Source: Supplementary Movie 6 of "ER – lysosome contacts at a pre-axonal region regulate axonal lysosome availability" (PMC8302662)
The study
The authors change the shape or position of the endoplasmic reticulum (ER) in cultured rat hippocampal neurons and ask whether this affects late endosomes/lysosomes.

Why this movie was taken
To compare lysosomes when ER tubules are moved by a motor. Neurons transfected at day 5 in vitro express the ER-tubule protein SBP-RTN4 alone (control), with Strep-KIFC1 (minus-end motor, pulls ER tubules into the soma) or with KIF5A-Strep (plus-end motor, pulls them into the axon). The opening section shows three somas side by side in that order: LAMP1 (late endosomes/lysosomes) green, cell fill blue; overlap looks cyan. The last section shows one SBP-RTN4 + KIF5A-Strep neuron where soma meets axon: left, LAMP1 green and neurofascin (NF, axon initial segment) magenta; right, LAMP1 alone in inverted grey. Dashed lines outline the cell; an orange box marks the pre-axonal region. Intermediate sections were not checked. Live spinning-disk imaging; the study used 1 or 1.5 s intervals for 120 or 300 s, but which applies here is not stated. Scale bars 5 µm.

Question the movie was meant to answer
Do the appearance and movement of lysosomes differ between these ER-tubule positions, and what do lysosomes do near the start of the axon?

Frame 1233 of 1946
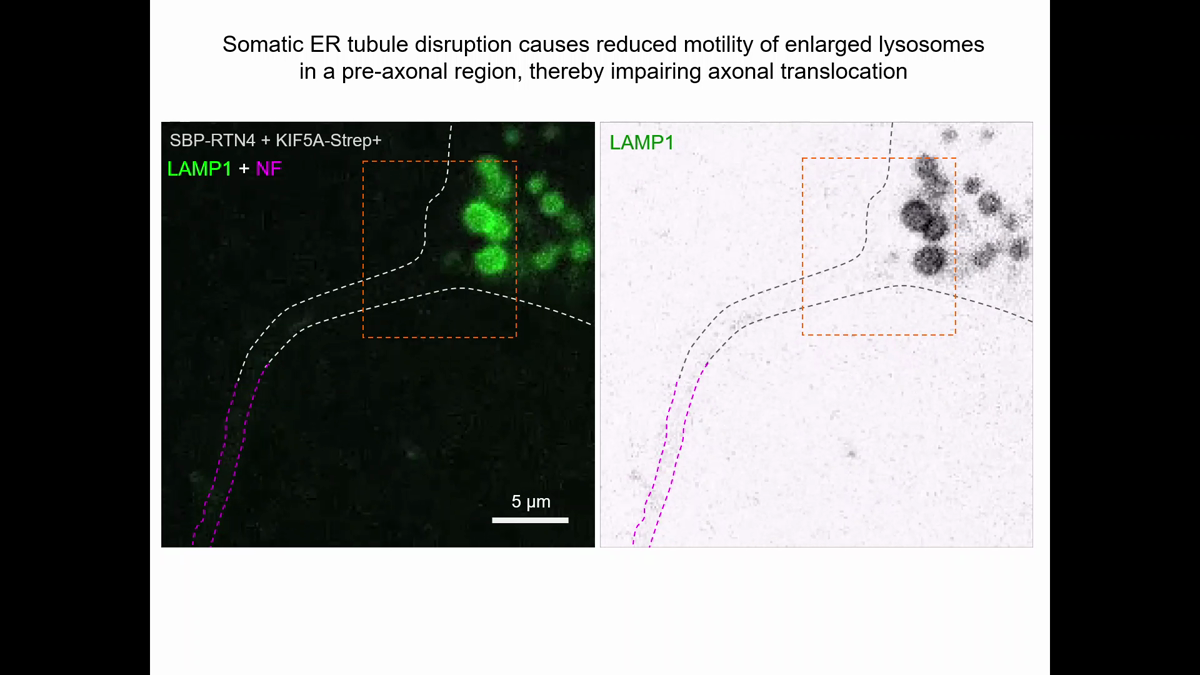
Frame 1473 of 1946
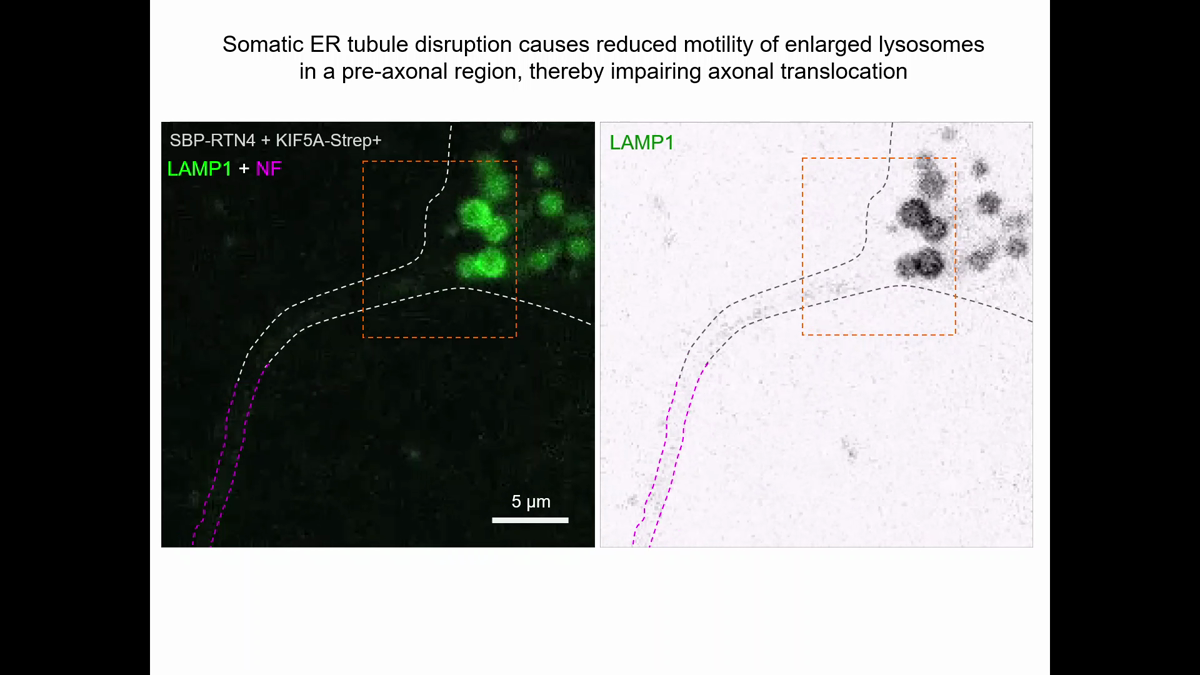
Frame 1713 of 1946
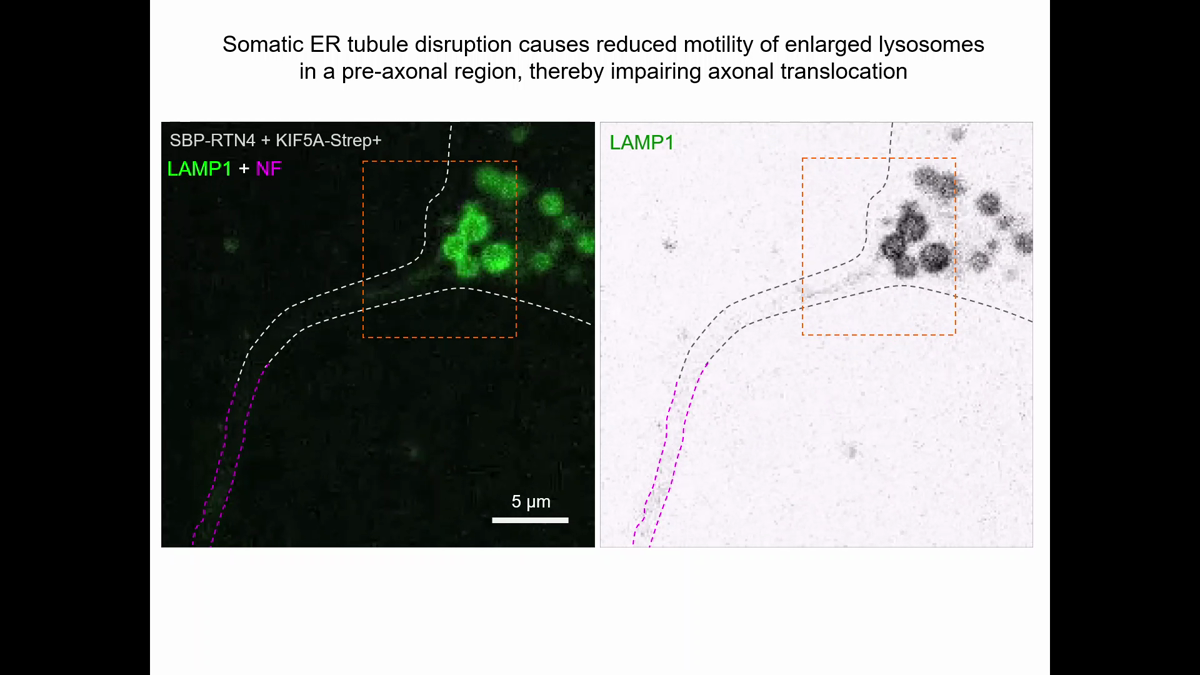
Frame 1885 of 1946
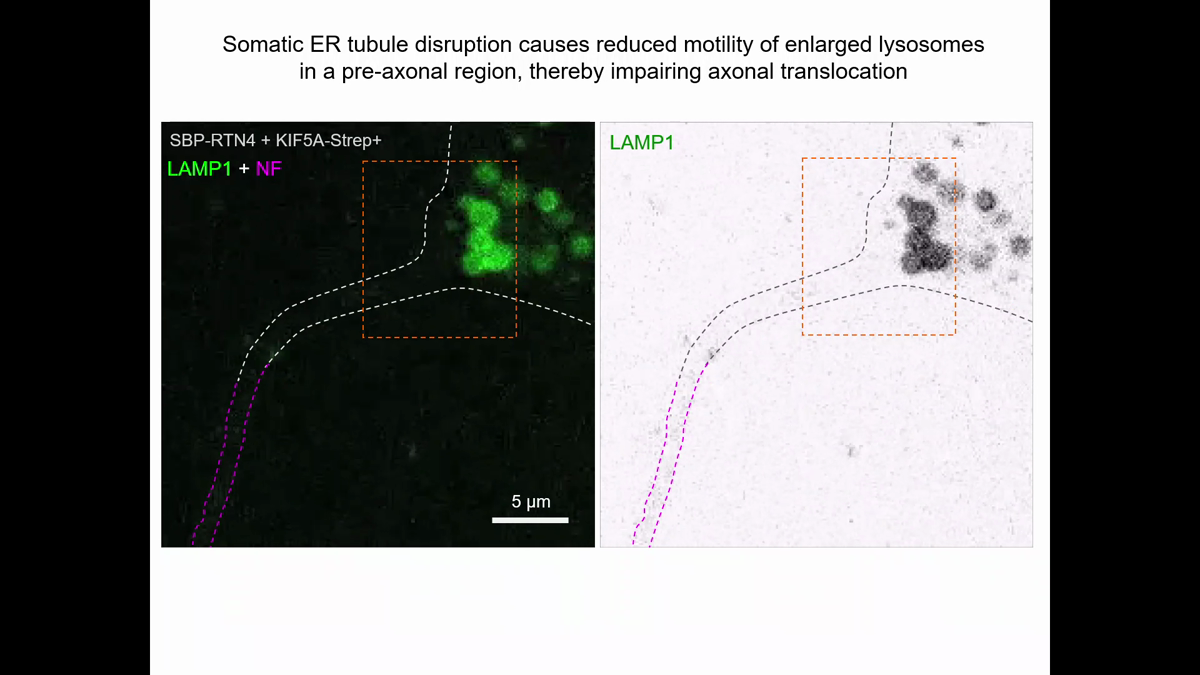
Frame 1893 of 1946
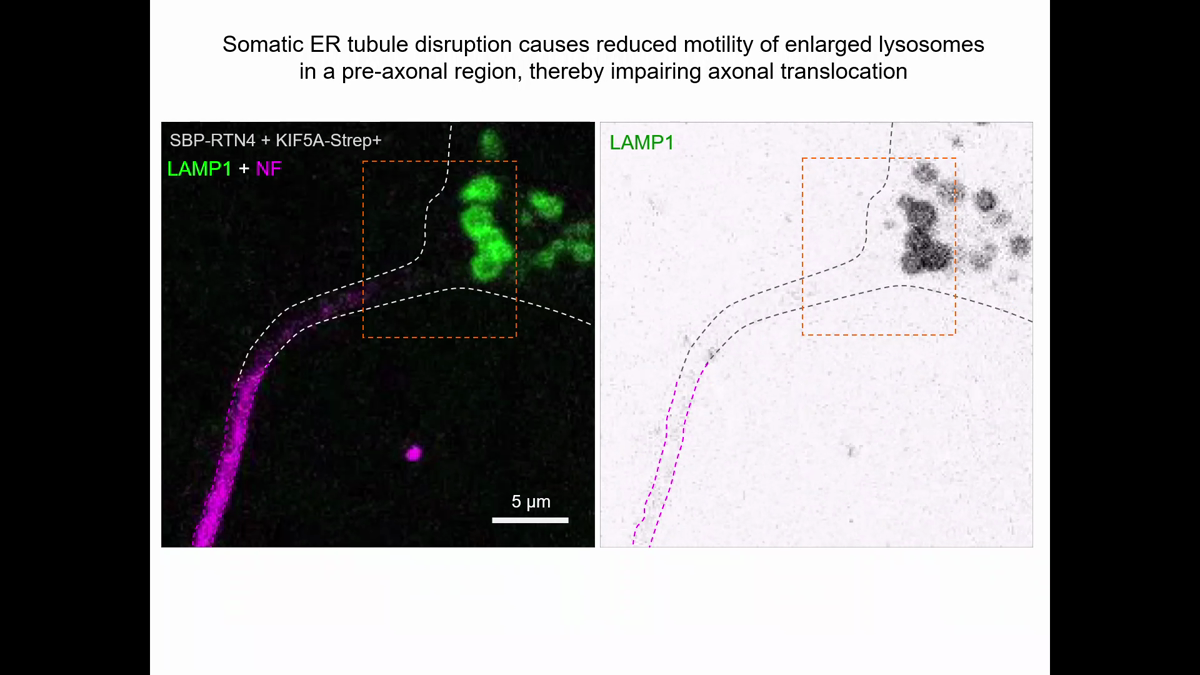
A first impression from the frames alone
Faint tubular LAMP1 signal at the axon's mouth may coincide with excursions of the large bodies. Faint LAMP1 signal lies ahead of the cluster when a large body is displaced axonward (about 1372, 1646, 1701-1713). Part of the later streak then separates and moves out. The 1449-1509 carrier is an exception, because it forms soon after a large body has swung back. Inference: a motor pulling a tubule from a large lysosome could drag the parent forward, and the parent would recoil when the tubule breaks or lets go. This would connect two events the notes treat separately, and would make thin tubules the only form in which stalled lysosomes export membrane. The sample is very small and no membrane link is resolved.

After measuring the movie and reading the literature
Faint lysosomal streaks coincide with large-lysosome lunges
In one neuron whose tubular ER has been moved into the axon, three of four faint streaks of lysosomal membrane at the mouth of the axon occurred while a swollen lysosome was lurching towards it, but only one of the four showed the full stretch, departure and recoil, and no physical pull was tested.

The missing tests come first. No membrane link, onset order or second cell could be examined, so a pull is not shown, and the one further axon-mouth movie I tried to measure (Movie 9) failed technically.

What is seen, in one cell: faint LAMP1 lines lie inside the neck between a cluster of swollen lysosomes and the axon. Neck signal and the cluster's front rise together (r=0.45, 0.25, 0.23 with distance), against about zero off the cell. Halo accounts for part of the nearest zone, and without three excursions the relation vanishes farther out. Three of four strong neck peaks fall in excursions; mean front position at the peaks beats time-shifted data at 3-5 µm (p 0.000) and 5-8 µm (p 0.020). The coincidence is therefore confirmed here, on three episodes.

The pull-and-recoil reading is weaker. One of four events shows advance, outward band and retreat together (1701-1753), and even its outward signal is moderate (p 0.03 and 0.06). Event 1 may be a tubule that extends and retracts. Event 2 is preceded by inward signal at both ranges and outward signal at short range, and its body stays forward after the streak fades. The clearest outward carrier, at 1449, has no lunge. With 28 uncorrected direction tests, and a quiet period that itself gives 0.05, single values mean little. In Movie 8 one swollen lysosome shifts about 0.28 µm towards its growing tubule, but hardly returns: some support for load, none for recoil.

Two-way traffic on shared tracks is the safer account. Fig. 2e shows that such neurons retain more inward than outward axonal LAMP1 events, and the kymograph shows inward bands. Yet the timing suggests some coupling, which could be no more than shared motor activity.

The paper already covers the ingredients: tubules that extend and retract from enlarged lysosomes (Fig. 4j), a still of LAMP1 tubules near swollen lysosomes in this same condition (Supplementary Fig. 3i), and kinesin-1 as a force for fission and axonal entry. Elsewhere kinesin-1 is needed for endosomal tubules to detach, while KIF5B knockdown did not affect another kind of lysosomal tubule. What remains new is the timing of neck streaks against lunges, in one cell. That thin tubules are the only exported form is untested. Photoactivating one large lysosome and imaging the neck faster would decide it.

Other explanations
(1) Tubule drags parent, parent recoils on release: about 22%. For: event 3 (1 of 4); event 1 has outward then inward signal as for a tubule that extends and retracts, with its body going out and back; parent shift in Movie 8 (1 of 1) during extension. Against: event 2 does not recoil (within the sampled period to 1681) as the streak fades; the 1449 carrier, clearest of all, has no lunge; Movie 8 parent scarcely returns; lag peak broad (0.49 at signal 5.3 s early, 0.45 at zero), so order unresolved; bearer of the streak not identified. (2) Arriving carriers contact or tug the cluster: about 12%. For: inward signal before event 2 (p 0.00 and 0.03) and a visible inward spot. Against: outward signal at 4-9 µm in the same window also p=0.00; 1 of 3 excursions. (3) Halo or focus: about 5%; explains part of 1.5-3 µm only. (4) 'Thin tubules are the only export form': not testable, parent membrane is unmarked; no estimate beyond this cell.

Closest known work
Nearest, opened: PMC8302662 (source): tubules on enlarged lysosomes, including a still in this condition, and the kinesin-1 force proposal. Left as new: timing of neck streaks against lunges of the large bodies, one cell. PMC7156633 (opened by passage): kinesin-1 needed for early-endosome tubule detachment in dendritic cells, possibly by pulling; no parent excursion in passages read. PMC12459091 (opened by passage): lysosomal tubules extend and retract under opposing adaptors; KIF5B knockdown without effect, which speaks against assuming kinesin-1 pulls all lysosomal tubules. PMC10203878 (StARD9 lysosome tubulation) and PMC5412567 (ER contacts and endosome tubule fission): abstract openings only. Six searches, open-licence papers only.

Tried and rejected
First slant-stack included the moving bright edge; redone at 4-9 and 4-13 µm and then with nulls. The nulls corrected my earlier statement that event 2 lets nothing out: a weak outward 4-13 µm signal follows it (p=0.01 of 28 tests). Movie 9 discarded as tracker failure; Movie 8 LAMP1-body r=0.94 discarded (few points); Movie 8 r=0.79 replaced by a window away from the parent edge, 0.53 overall. 225 of 300 source frames available.

